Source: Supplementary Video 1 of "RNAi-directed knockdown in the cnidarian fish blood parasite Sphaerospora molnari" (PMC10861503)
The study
The authors set up RNA interference in blood stages of S. molnari, a myxozoan parasite of common carp. Parasites are isolated from carp blood, kept in short-term culture and soaked in double-stranded RNA (dsRNA) against one of two unusual actins, ACT1 or ACT2. Earlier work described a non-directional rotation of these cells on their own axis, linked to folds of the primary cell's membrane, and implicated ACT1 in it.

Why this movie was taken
It is the ACT1 dsRNA sample at 48 h, to be compared with untreated cells and cells given non-target GFP dsRNA; other movies cover 24 h and ACT2. Live cells in a 96-well plate, inverted light microscope, 40× objective, one grey transmitted-light panel with no fluorescent marker. Stated recording: 29.97 frames per second, 60 s in total; only about one in four frames of this file is distinct. Scale bar 5 µm. "VEED.IO" is an editing-software watermark.

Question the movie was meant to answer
How do the cells move, and what do their surfaces do, 48 h into treatment with ACT1 dsRNA?

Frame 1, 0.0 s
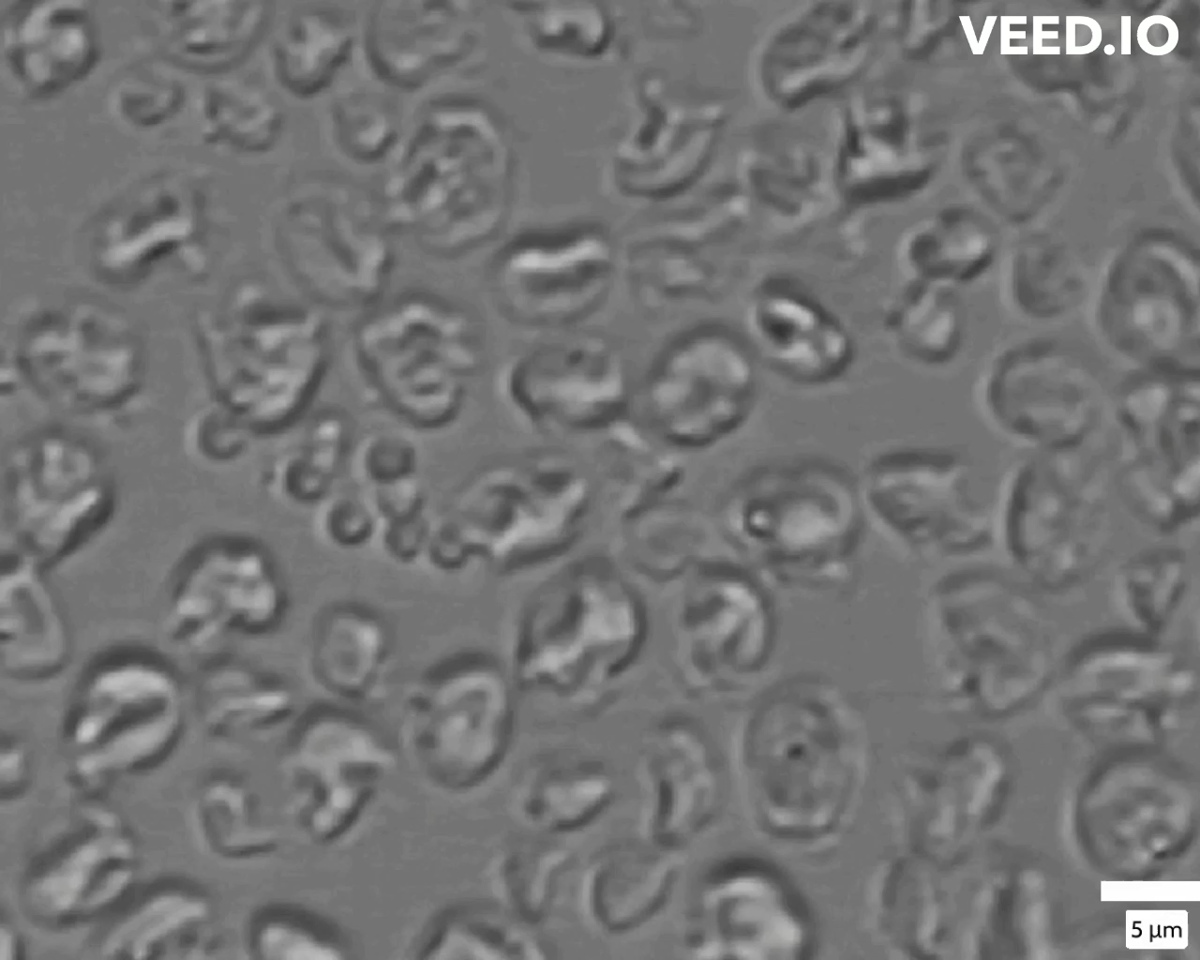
These are blood stages of *Sphaerospora molnari*, a cnidarian reduced to a few cells nested within one another: a primary cell carries secondary cells inside it. In earlier work the primary cell kept raising folds that lasted 0.5-1 s, reabsorbing them and raising new ones elsewhere, so it turned on its own axis, in ever-changing directions, without travelling; ACT1 was implicated because antibody against it labels the primary cell's periphery (PMC5159882). Parasites stopped with an actin inhibitor were bound more often by carp leukocytes, so tumbling probably helps them evade immune cells (PMC5159882). Soaking in ACT1 dsRNA should lead the parasite's RNAi machinery to destroy ACT1 mRNA; motility would then weaken only as existing ACT1 protein turns over, probably why 48 h was chosen.

At this point the population is mixed in shape. Some cells are rounded or oval with fairly smooth outlines and visible internal bodies, probably secondary cells or vacuoles. Others carry ridges, notches or crescent-like bends, as expected if the primary cell still forms folds, although a collapsed or damaged cell could look similar. Small round bodies sit in a cluster, some against an elongated cell; they may be blebs, released inner cells or debris. Unlabelled contrast depends on focus, so some ridges may be internal boundaries. A single frame shows neither movement nor knockdown: whether cells fold and turn must come from the frames ahead.

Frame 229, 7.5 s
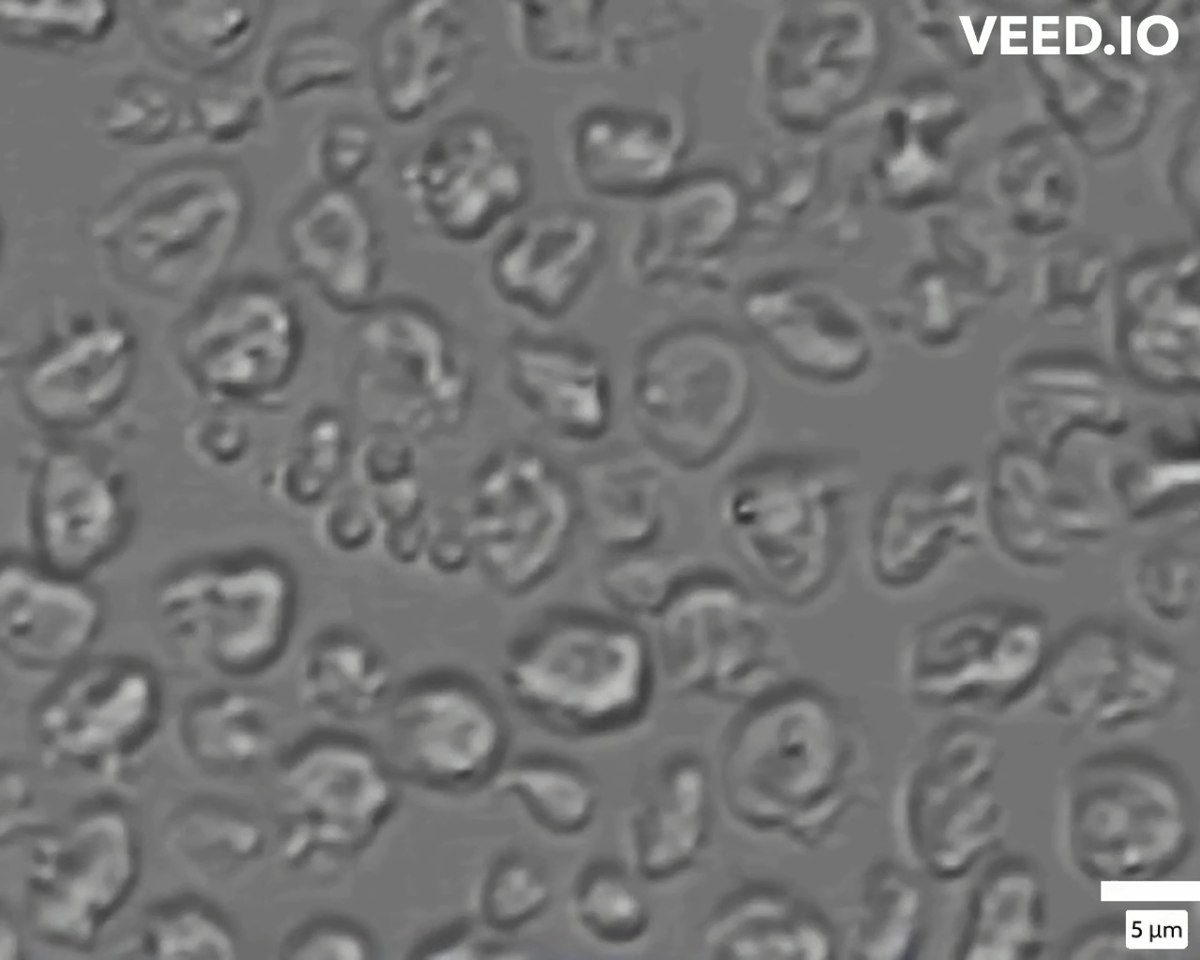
Forty-eight hours into ACT1 dsRNA, the parasites are still vigorously motile: most primary cells refold their surfaces within a second or two while staying near the same spot. The small round bodies barely move, so flow or stage drift cannot explain this; the cells are spending energy on it. Beside that cluster, one notched cell rounds up, puts out a pointed extension at about 3.8 s, compacts, then opens into a hooked shape. Its neighbour extends a narrow spike and withdraws it by 5 s. Such reversibility argues against my earlier alternative of collapsed cells, at least for these two.

Shape change this fast probably needs rapid remodelling of the cortical actin, perhaps with myosin pulling. Remaining ACT1, ACT2 or incomplete knockdown could sustain it. What I cannot follow is one fold travelling steadily around a cell, so deformation is clear but axial rotation is not. Whether motility is weakened or altered requires the untreated and GFP dsRNA controls.

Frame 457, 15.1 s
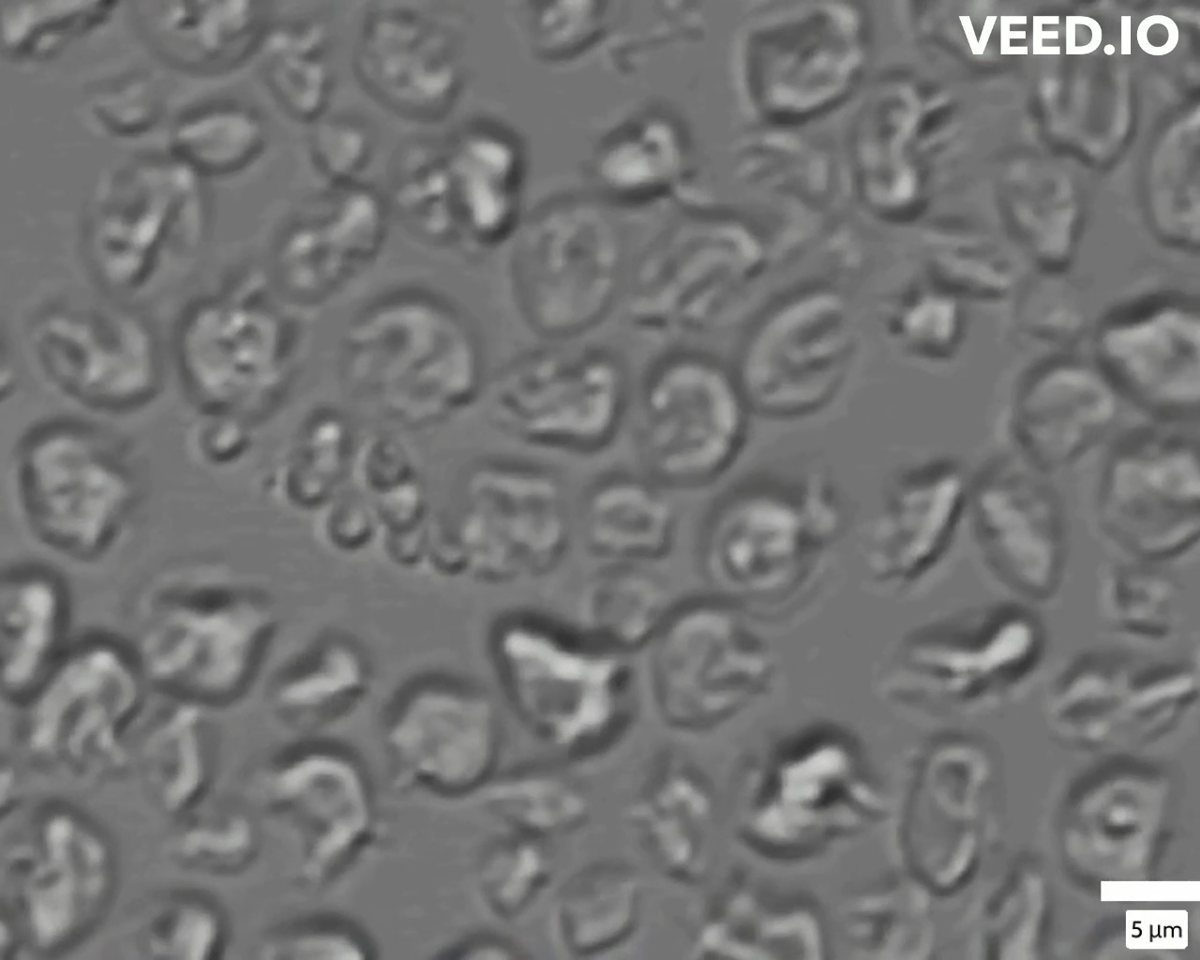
Motility continues without obvious slowing, and smooth and folded shapes now look like passing states of the same parasite. A large rounded cell with a visible inner body crumples into a compact, ridged form by 8.8 s and is still folded at 15.1 s. The cell below the round-body cluster ruffles, draws out corners by 11.3 s, narrows to a crescent at 13.8 s, then broadens again. Local cortical contraction and protrusion probably drive this, although tilting could add to the apparent narrowing.

One parasite offers a landmark for rotation: a dense granule shifts along its margin by 10.1 s, then returns partway by 13.8 s as the cell elongates and rounds up. That suggests rocking or internal displacement rather than a sustained turn, though the granule could instead move within the cytoplasm. A neighbouring cell stays nearly round until it becomes slightly angular at the end, so activity varies between cells; uneven knockdown is one possible cause, but ordinary variation is another.

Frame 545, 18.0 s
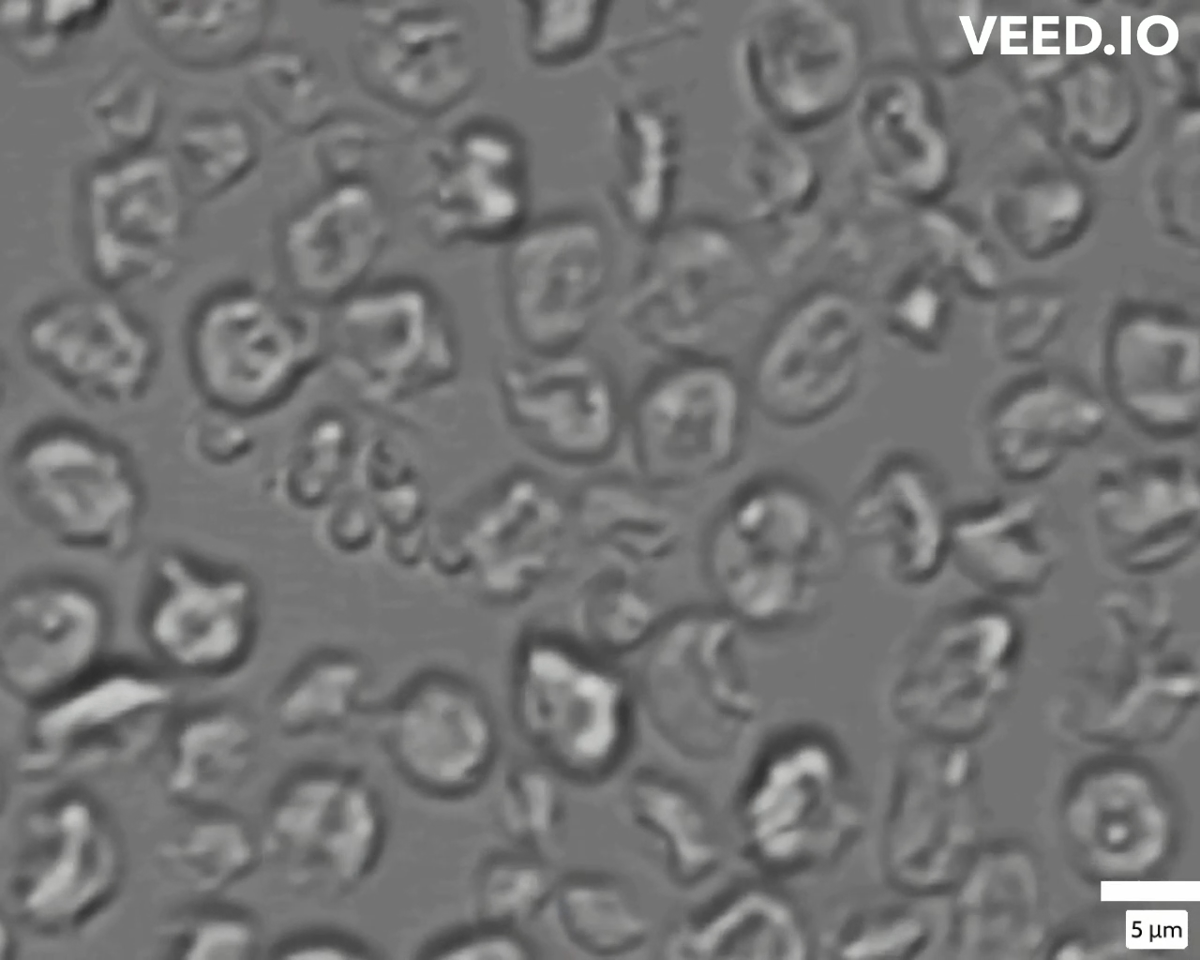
The primary cells keep refolding strongly, each on its own schedule, which points to control within each cell rather than a shared push from the medium. At the left edge of the field, one parasite contracts: it is broad and ridged until about 16.6 s, then rounds up, pushes out a pointed corner and by 18.0 s is compact with two horns. Beside it, an arched cell with a frilled margin narrows to a blade, while the adjoining crescent holds its shape until 17.1 s and then opens within half a second into a disc showing an inner body. Below them, a hooked cell gradually closes into a rounder, ruffled one.

Cortical actin remodelling probably drives the horns and the closing hook. The blade and disc forms are less certain: a flattened cell tipping from edge to face would look the same. Near mid-field, the parasite with the dense granule begins to turn: the granule, now bright, moves clockwise from the left flank at 15-16 s to the upper left by 18.0 s, roughly a sixth of a turn, while the cell stays in place. This could be whole-cell turning or moving contents, and no turn is complete yet. The small round bodies still hold their shape and place, as expected if they lack this motility.

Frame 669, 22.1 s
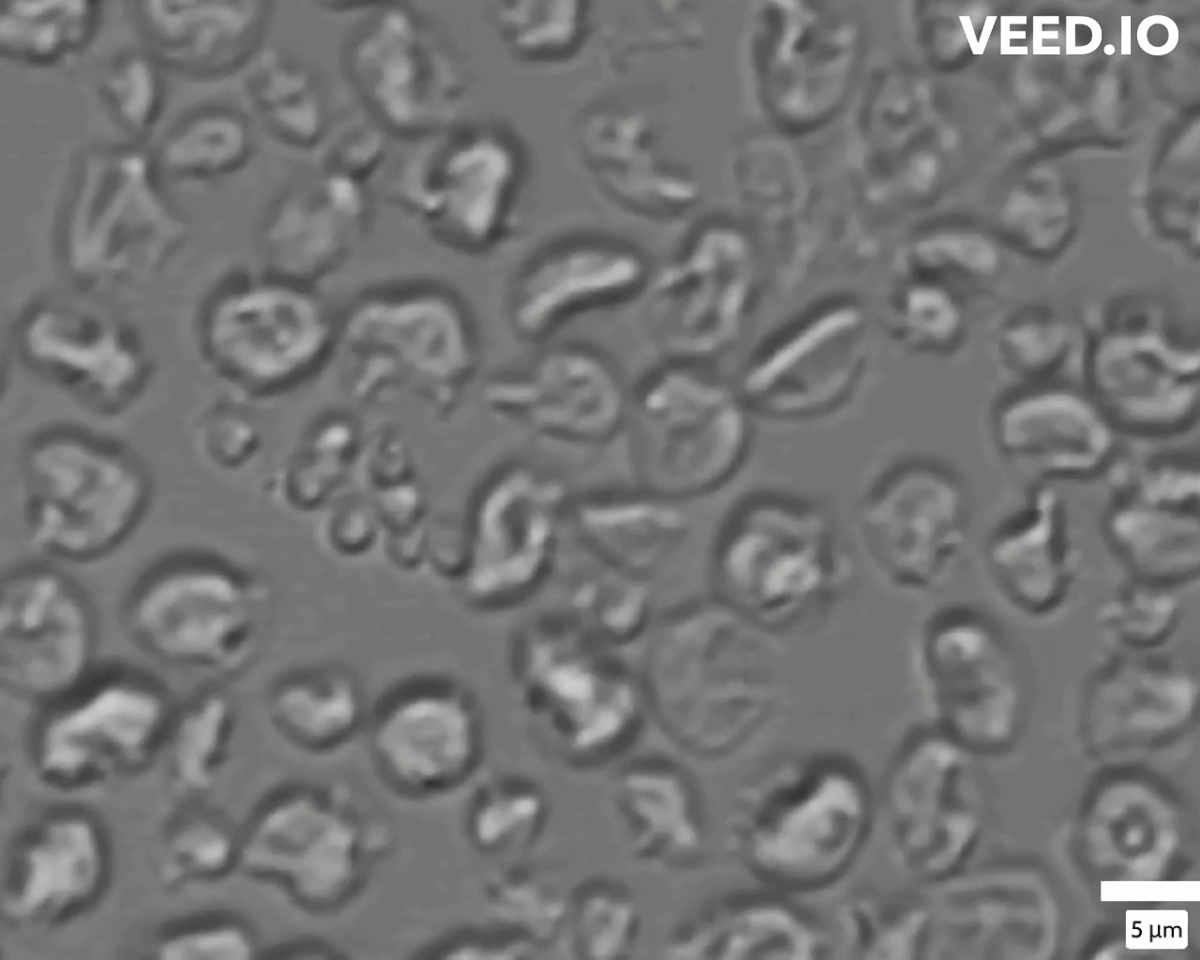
At least one primary cell now appears to turn on its own axis. In the granule-bearing parasite near mid-field, the same one whose granule rocked along the margin before, the bright granule sweeps clockwise from the top margin at 18.7 s to the opposite flank by 20.8 s and is on the lower side by 22.1 s. It has covered about half a turn since 18.0 s. A pale inner body, probably a secondary cell, swings the same way from the base up the other side as the cell stays in place. Two landmarks circling together favour rotation over a drifting granule, though contents turning inside a stationary membrane could look similar. The last part is less certain, because from about 21.5 s the granule merges with a bright internal body.

Folding continues alongside. The two-horned cell is smoother by 20.1 s, and a bent parasite to the side of the granule-bearing one passes through a ring and a tailed club before spreading into an oval within about 2 s, then stays rounded. Axial turning and folding therefore both persist in some parasites 48 h into ACT1 dsRNA.

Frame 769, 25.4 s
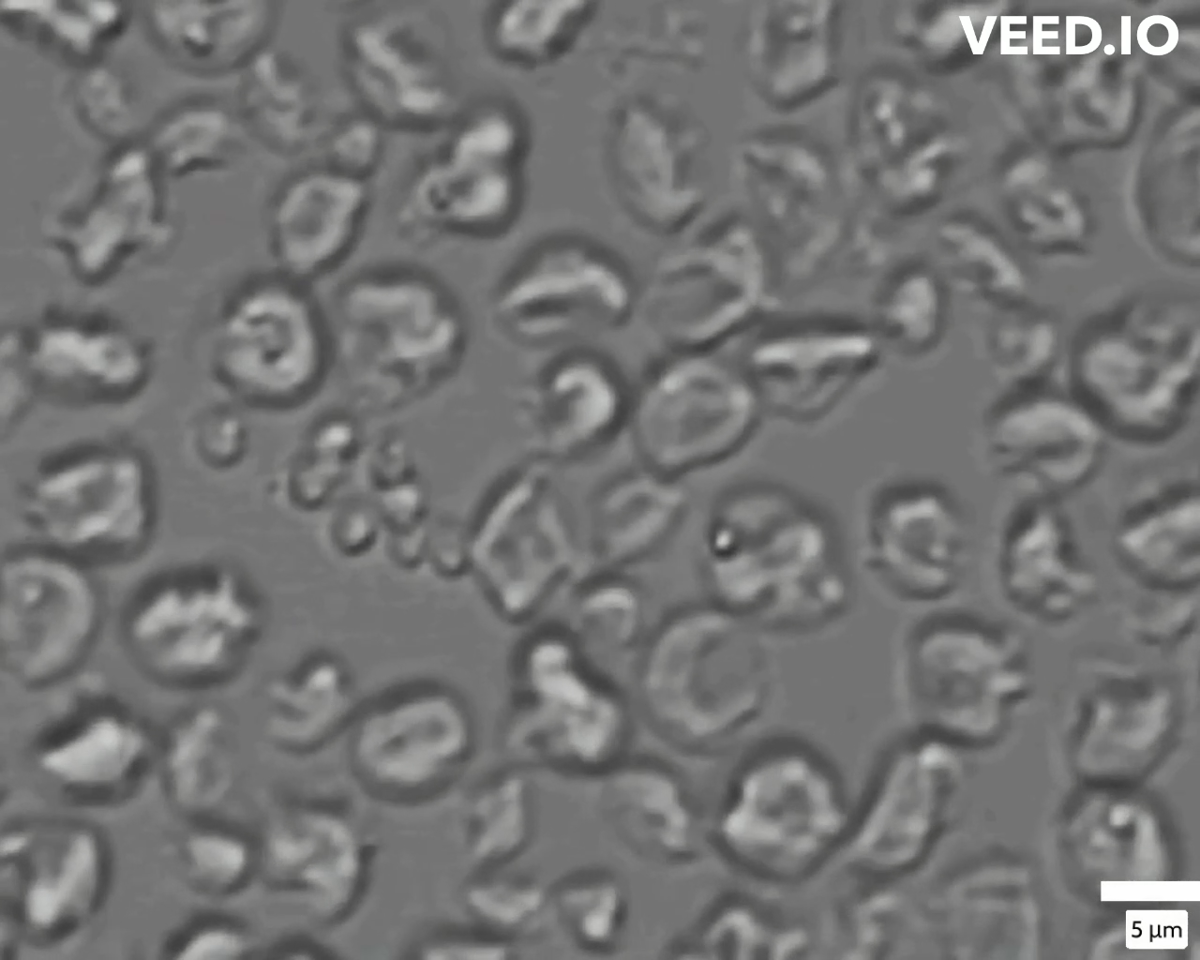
The granule-bearing primary cell near mid-field appears to complete about one full turn while also stretching and recoiling. Its granule passes from the lower side to the lower left by 23.2 s, the left flank by 24.0 s and the upper left by 25.4 s. It was on the left flank at about 15 s and has gone clockwise over the top, the far flank and the base since, so one circuit takes roughly 9-10 s. The weakest link is the passage across the base, where the granule is hard to separate from a bright inner body; contents circling inside a stationary membrane also remain possible.

Meanwhile the cell, compact and ruffled at first, draws out a tapered tip by 23.2 s that reaches toward, and perhaps touches, its neighbour, then shortens into a rounded shape by 25.4 s. As the granule rises, the blunting tip swings down, the same clockwise sense, so surface and contents turn together here. The neighbour is not dragged along, which argues against lasting adhesion or fusion. Local actin assembly followed by cortical contraction is the likely mechanism.

The broad, thin cell below keeps its outline while a curved ridge develops and shifts inside it, leaving a crescent at 25.4 s, perhaps a membrane fold moving over the surface. Beside the still-inert round bodies, a hooked cell opens into an angular, diamond-like shape.

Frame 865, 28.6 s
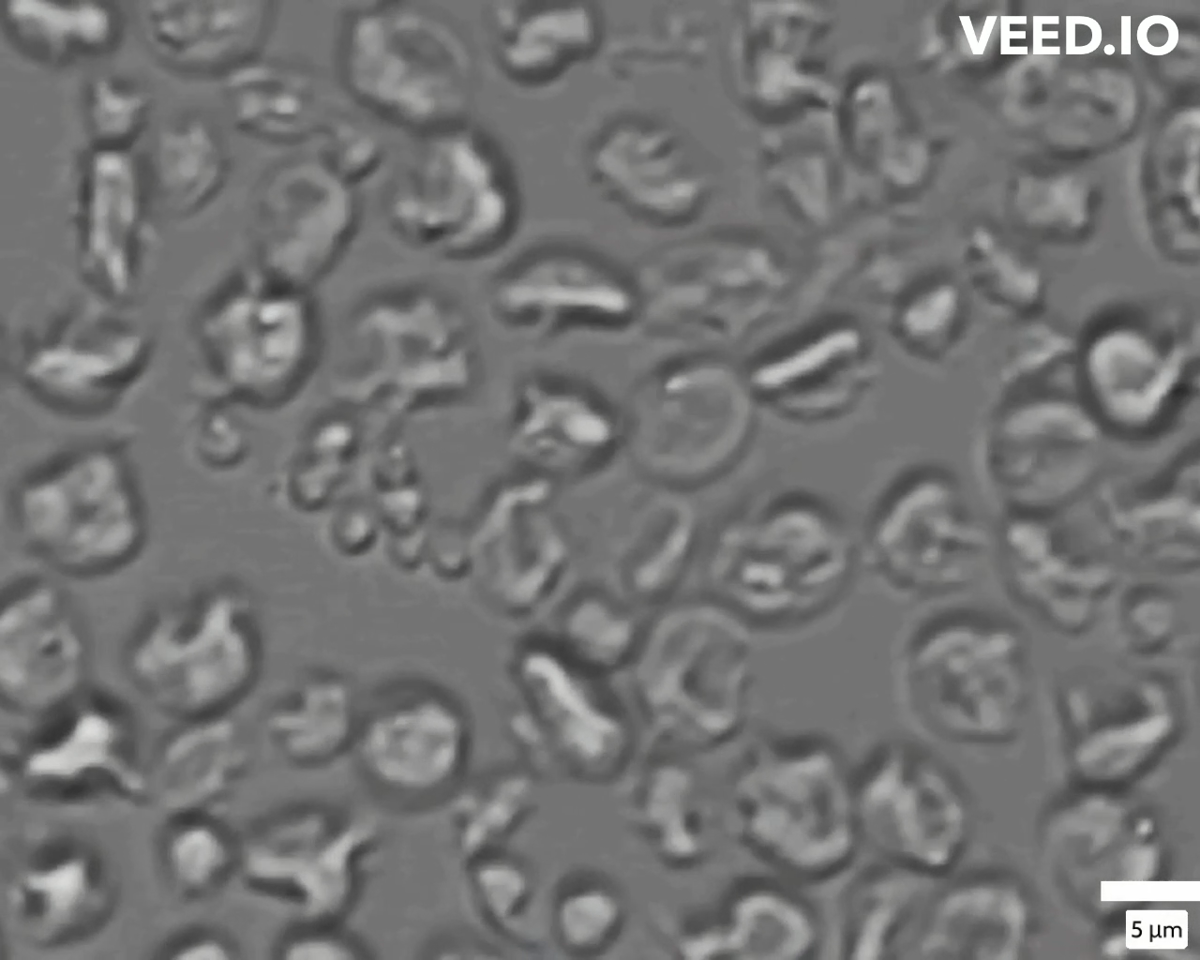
The primary cells keep building and dismantling membrane projections within about a second, so their cortex remains highly dynamic. Near the left edge, a compact cell becomes lobed by 26.5 s, sends out a point at 27.5 s, then branches into several horns, one drawn into a tapered tail by 28.6 s. A smaller neighbour shows turnover more clearly: its finger-like folds disappear as it smooths by 27.0 s and reappear at 27.5 s. Local actin assembly and contraction probably drive both, though which actin supports them is not shown.

The granule-bearing cell now reverses: after its clockwise circuit, the granule slides back counterclockwise from the upper left to the lower left by 28.5 s, perhaps 60°. Earlier work describes just such changing rotation direction in untreated parasites (PMC5159882). Near the left edge, an oval cell switches from grooved oval to rounder form at 27.0 s, back, then round again at 28.6 s, which could be rocking or cyclic folding.

My description of a crescent in the broad cell was of a passing state: that cell fills out at 26.0 and 27.0 s, with a crescent between, and is ridged by 28.6 s. This favours recurrent folding or tilting over a lastingly displaced inner cell.

